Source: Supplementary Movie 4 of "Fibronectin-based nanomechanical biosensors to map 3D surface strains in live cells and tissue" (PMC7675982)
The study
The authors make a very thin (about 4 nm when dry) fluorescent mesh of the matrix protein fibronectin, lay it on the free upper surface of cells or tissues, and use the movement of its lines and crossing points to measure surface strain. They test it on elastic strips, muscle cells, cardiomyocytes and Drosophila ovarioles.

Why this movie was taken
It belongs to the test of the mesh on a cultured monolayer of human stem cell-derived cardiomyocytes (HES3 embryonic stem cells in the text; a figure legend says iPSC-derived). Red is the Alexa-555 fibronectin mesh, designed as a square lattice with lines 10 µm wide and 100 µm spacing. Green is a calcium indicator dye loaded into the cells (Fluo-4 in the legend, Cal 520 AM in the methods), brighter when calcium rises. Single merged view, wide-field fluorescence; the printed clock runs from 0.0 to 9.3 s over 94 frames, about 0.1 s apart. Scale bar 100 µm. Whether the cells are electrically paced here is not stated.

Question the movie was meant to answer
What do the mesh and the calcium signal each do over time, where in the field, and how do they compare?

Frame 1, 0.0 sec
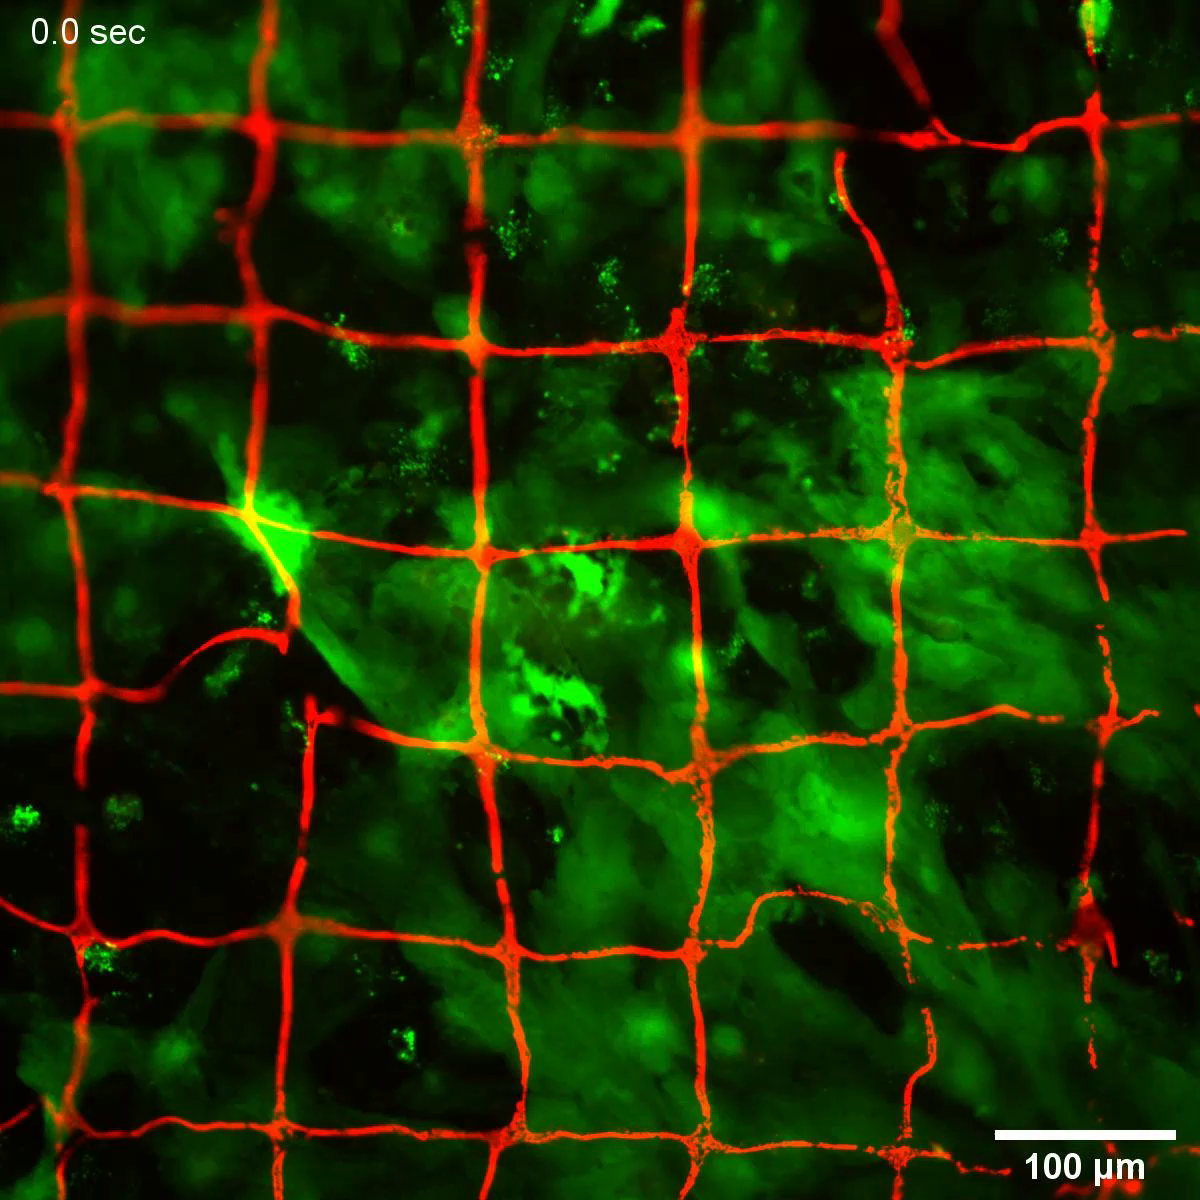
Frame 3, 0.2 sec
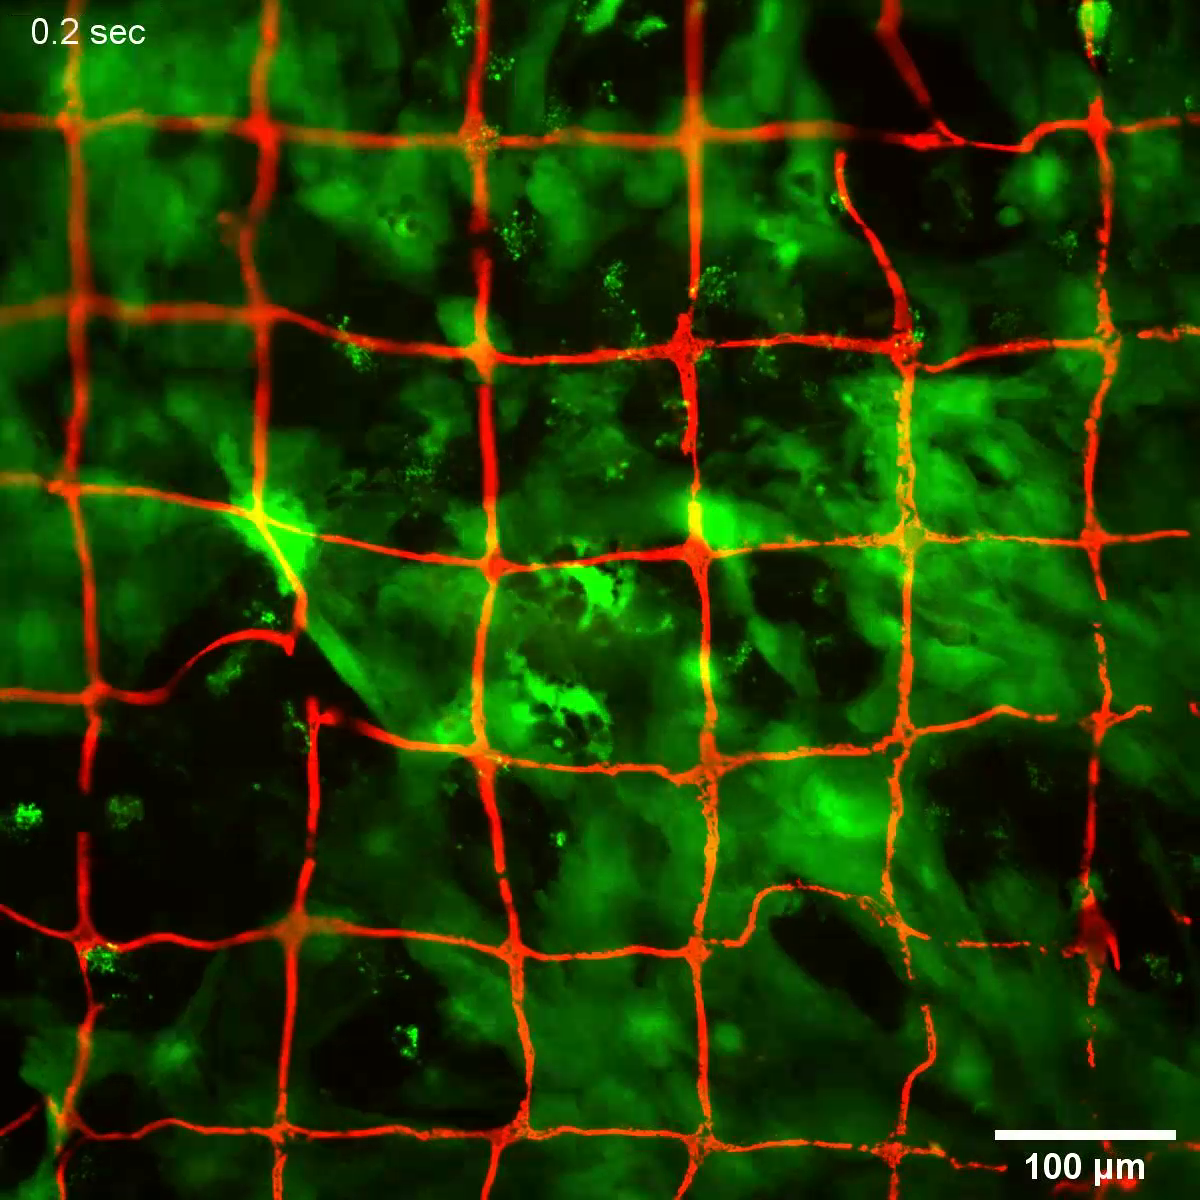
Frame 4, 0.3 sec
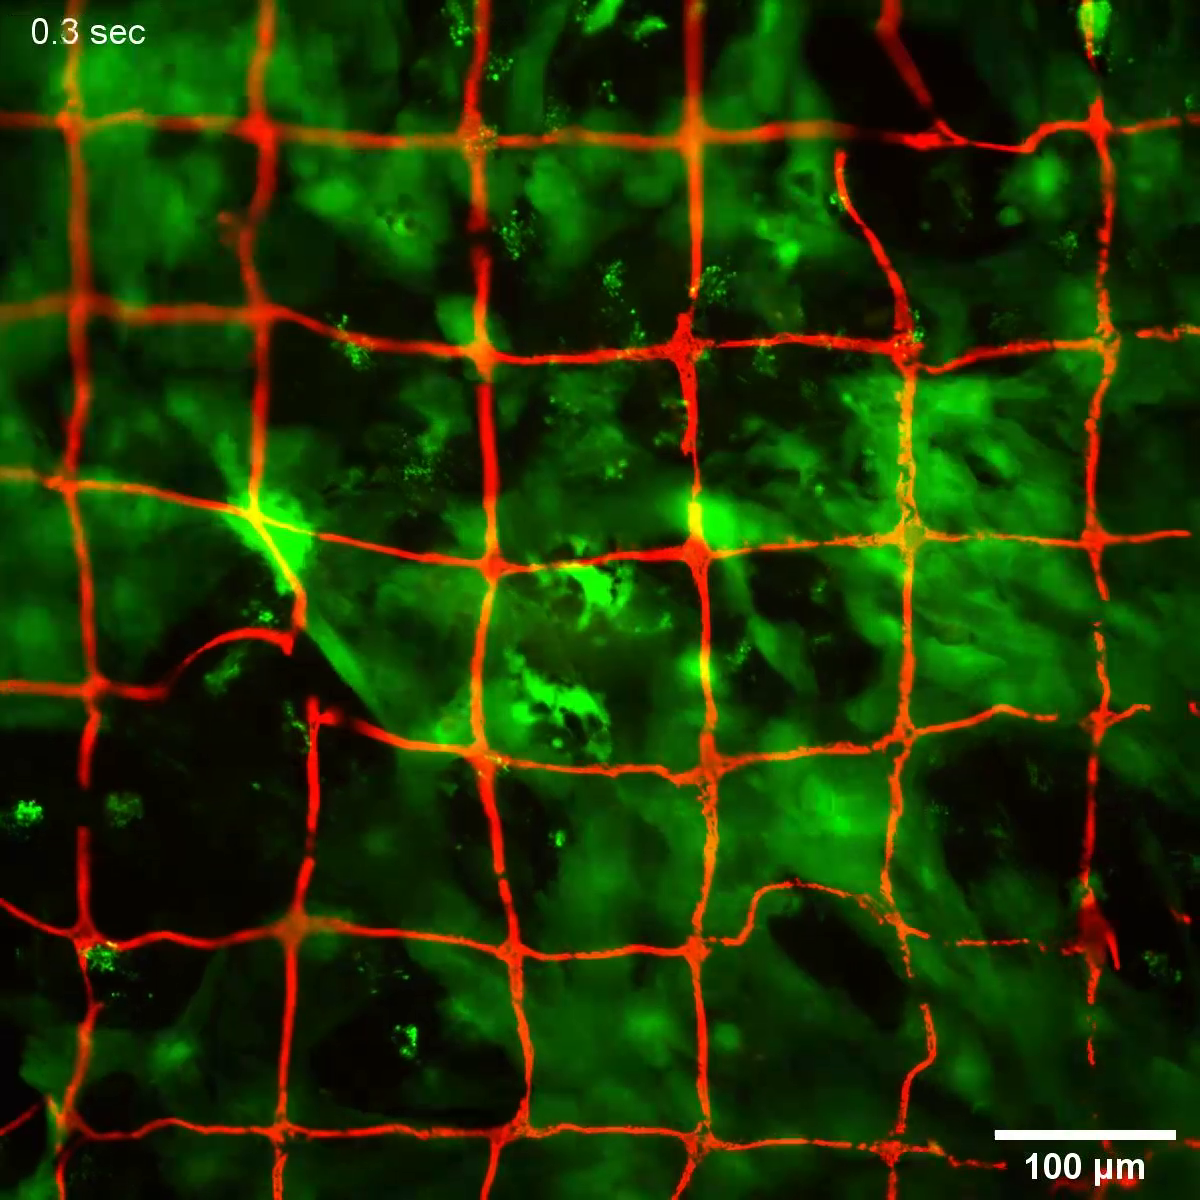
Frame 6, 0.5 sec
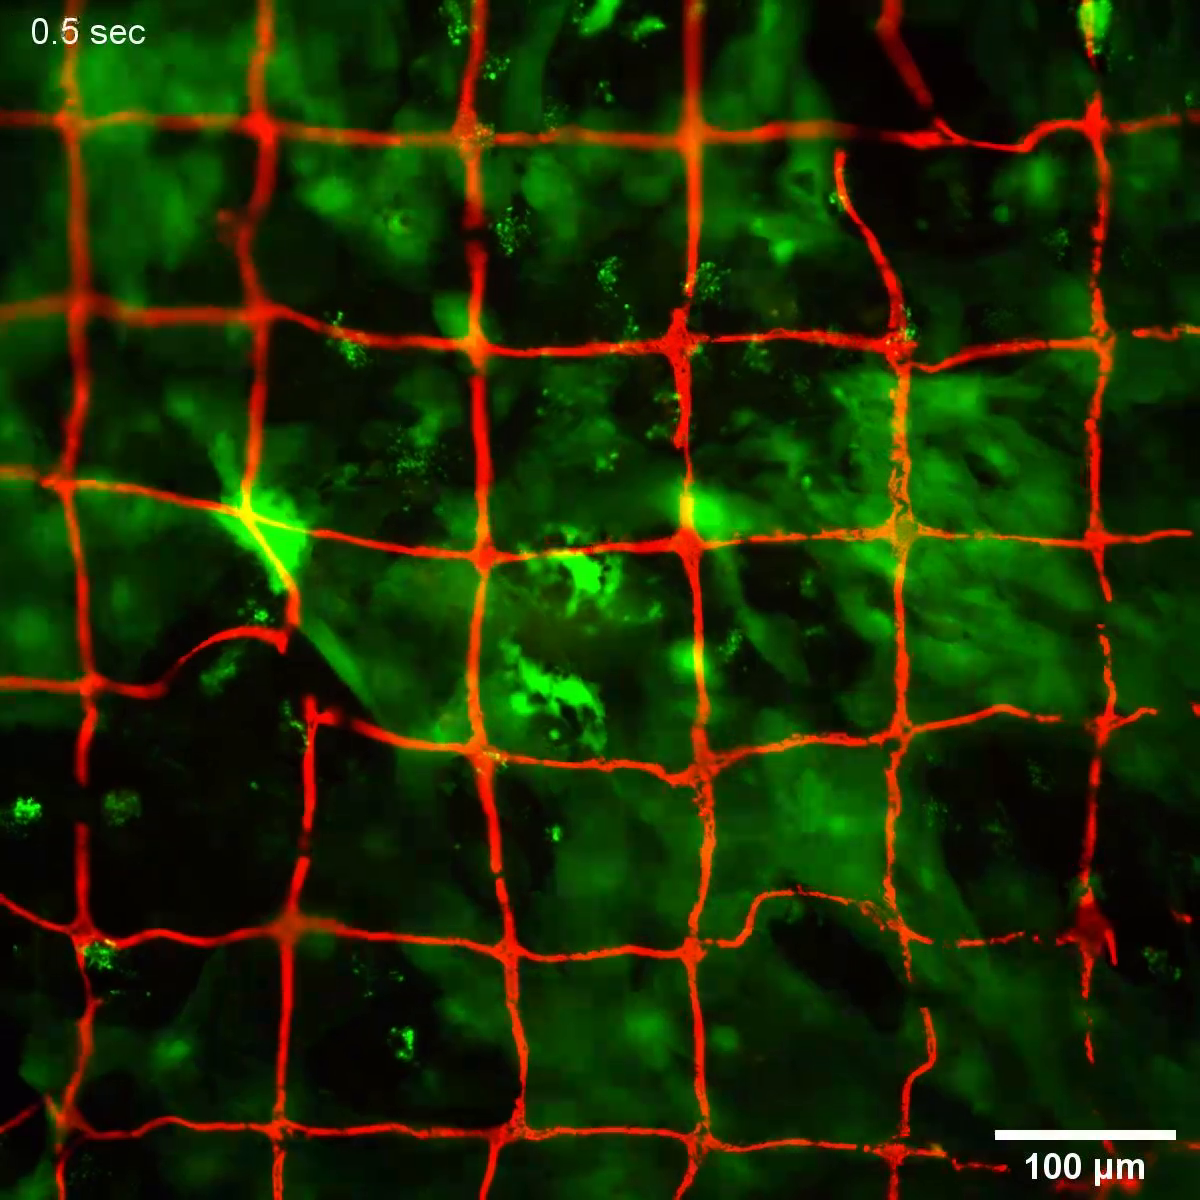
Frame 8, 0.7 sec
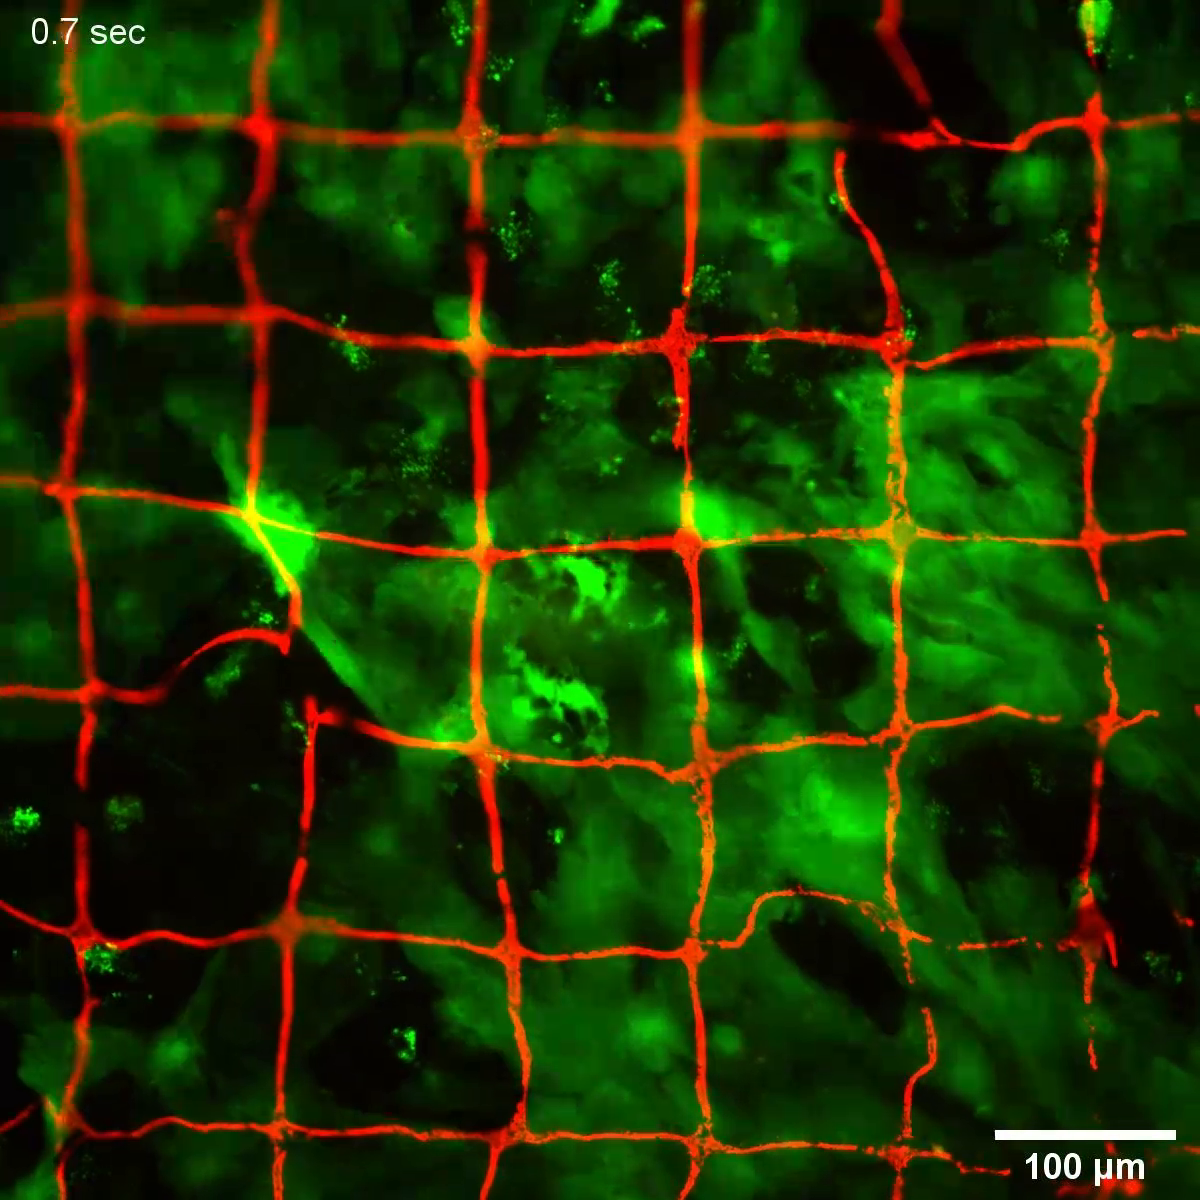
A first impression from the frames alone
Mesh and calcium records slide past each other, so the merge cannot give calcium-to-strain delay. Seen: debris in the calcium channel and the mesh over the same cells should move together. Yet the mesh trails the debris by about 0.06 s at the start, matches it near 5.5-6.5 s, and leads by about 0.06 s at the end. The repeat periods measured in the notes are about 0.669 s (calcium channel) and 0.660 s (mesh). Inference: the channels were recorded separately at slightly different beat rates or frame intervals, then merged. Mesh moving before the cells under it cannot be physiological. A reader could mistake the drift for a changing excitation-contraction delay. Progressive mesh slip could shift amplitude or resting shape, but not timing in this steady way.

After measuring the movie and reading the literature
Mesh and calcium halves show different heartbeats
In this one merged movie of beating heart cells, the red mesh and the green calcium layer slide past each other over 14 beats and are probably two separate recordings, so their relative timing should not be read as the delay between calcium and contraction.

What could not be tested comes first. Raw timestamps are unavailable here and no other movie opened (0 of 5) holds both layers. How the layers were recorded is therefore inferred from one movie of 14 beats.

A thin fibronectin mesh lying on heart cells should ride with the cells beneath it. Bright debris in the calcium (green) layer reports cell movement, so debris and mesh crossings give two position records of one sheet. They do not keep time. All 6 green targets repeat every 6.70 frames and all 7 mesh crossings every 6.60-6.62; the most variable boxes across the field agree. The mesh trails by 0.06-0.09 s in the first six beats, nearly matches for six, and leads in the last two. Well-tracked objects within one layer stay locked. The first reader's numbers hold; the slide is uneven, not steady.

The unevenness bears on cause. Spontaneous beats vary slightly, and each layer has its own pattern. The 4 green targets share theirs (0.83-0.98) and 3 of 4 crossings share theirs (0.93-0.95; the fourth only 0.36-0.61), while the layers correlate at -0.54. One series of beats seen through clocks 1.5% apart should give 0.68-0.91 and a nearly straight lag. That simple clock mismatch, one of the reader's two options, is rejected.

Some results pull the other way. Shifting the series by three beats raises the correlation to 0.56-0.60. The overlapping intervals still differ by 1.5%, so trimming alone fails, but trimming plus a clock error is not firmly excluded. The -0.54 is not significant by itself, and a red-haze test was inconclusive.

The mismatch is of ordinary size: interval variation here is 1.5-1.6%, against a published 2% in embryonic-stem-cell heart cells. In the paper's Supplementary Fig. 6, read by eye, spontaneous mesh and calcium peaks are about 0.53 and 0.58 s apart, but both near 0.51 s when paced. That favours wandering beat rate, if settings were unchanged.

For the paper the effect is modest. The authors compare frequency. Over this length, frequency bins are about 0.1 Hz wide, so 1.49 and 1.51 Hz look alike. They do not mention sequential capture in passages read, and I found no delay claimed. The caution is for reuse of this movie: its calcium-to-mesh timing should not be measured as merged. Others already record both together. No new biology.

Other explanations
Same beats, fixed clock mismatch, aligned as shown (first reader's second option): about 2%; predicts matching irregularity and a straight lag; both fail.
Same beats, but one layer trimmed by about three beats: at equal clocks this fails, because the overlapping intervals still differ by about 1.5% (6.67 v 6.58, or 6.74 v 6.63 frames). Trimming plus a clock mismatch is not firmly excluded: about 4%. The best shifted correlation, 0.60 from 9 shifts tried, is below the simulated range, but that simulation was not run for shifted series. The merge would still pair different beats.
Irregular or dropped frames in one layer of a simultaneous recording: about 4%; no duplicated frames, but dropped frames cannot be seen without timestamps.
Real changing calcium-to-contraction delay: below 1%; the compared features are positions, not calcium level.
Mesh slip or lag: below 1%; cannot give a different period or a lead.
Tracking error from calcium brightness: below 1%; all 6 green targets agree, including debris over dark cells, and red uses mesh only.

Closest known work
Nearest: PMC5754453 (opened in passages) measures motion and Fluo-4 calcium from one video and reports the time between them; same need for a single record, different preparation, no audit of a merged movie.
PMC6754438 (opened in passages): simultaneous voltage, calcium and contraction in hiPSC-cardiomyocytes, said to reduce bias 'compared to asynchronous measurements'; the principle is already stated there.
PMC6773847 (opened in passages): beat-rate variability, mean CV 0.020 (hESC) and 0.030 (hiPSC); makes a 1.5% mismatch ordinary.
PMC7675982 (opened): the source.
PMC4263077 (search opening only): optical gating of beating hearts; a lead, not a test.
Left as new: only the fact that this particular movie's layers do not share one timing.

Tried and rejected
Cell haze in the red layer, to see one object in both layers: best periods 6.65-6.69, between the two or nearer green (red fits better at 6.70 than 6.60), poor fits. Taken alone this goes against a clean split; green-to-red mixing by video compression is the likely reason but was not tested, so inconclusive.
Placing Movie 5 in the main movie by its trace: many boxes at many lags pass r = 0.94, so only its period is used.
Movies 6 and 7: single layer, cannot test the slide. Movie 8: about 67.5 rendered frames per beat, too short to separate 0.660 from 0.670 s.
Circular-shift surrogates too broad to prove independence.
Calcium-to-motion delay inside green: calcium half-rise is about 0.03-0.05 s before tissue motion in 4 of 7 blocks, about 0.01-0.03 s in 2, and later than the tracked targets in 1; movement contaminates intensity, so no delay is claimed.

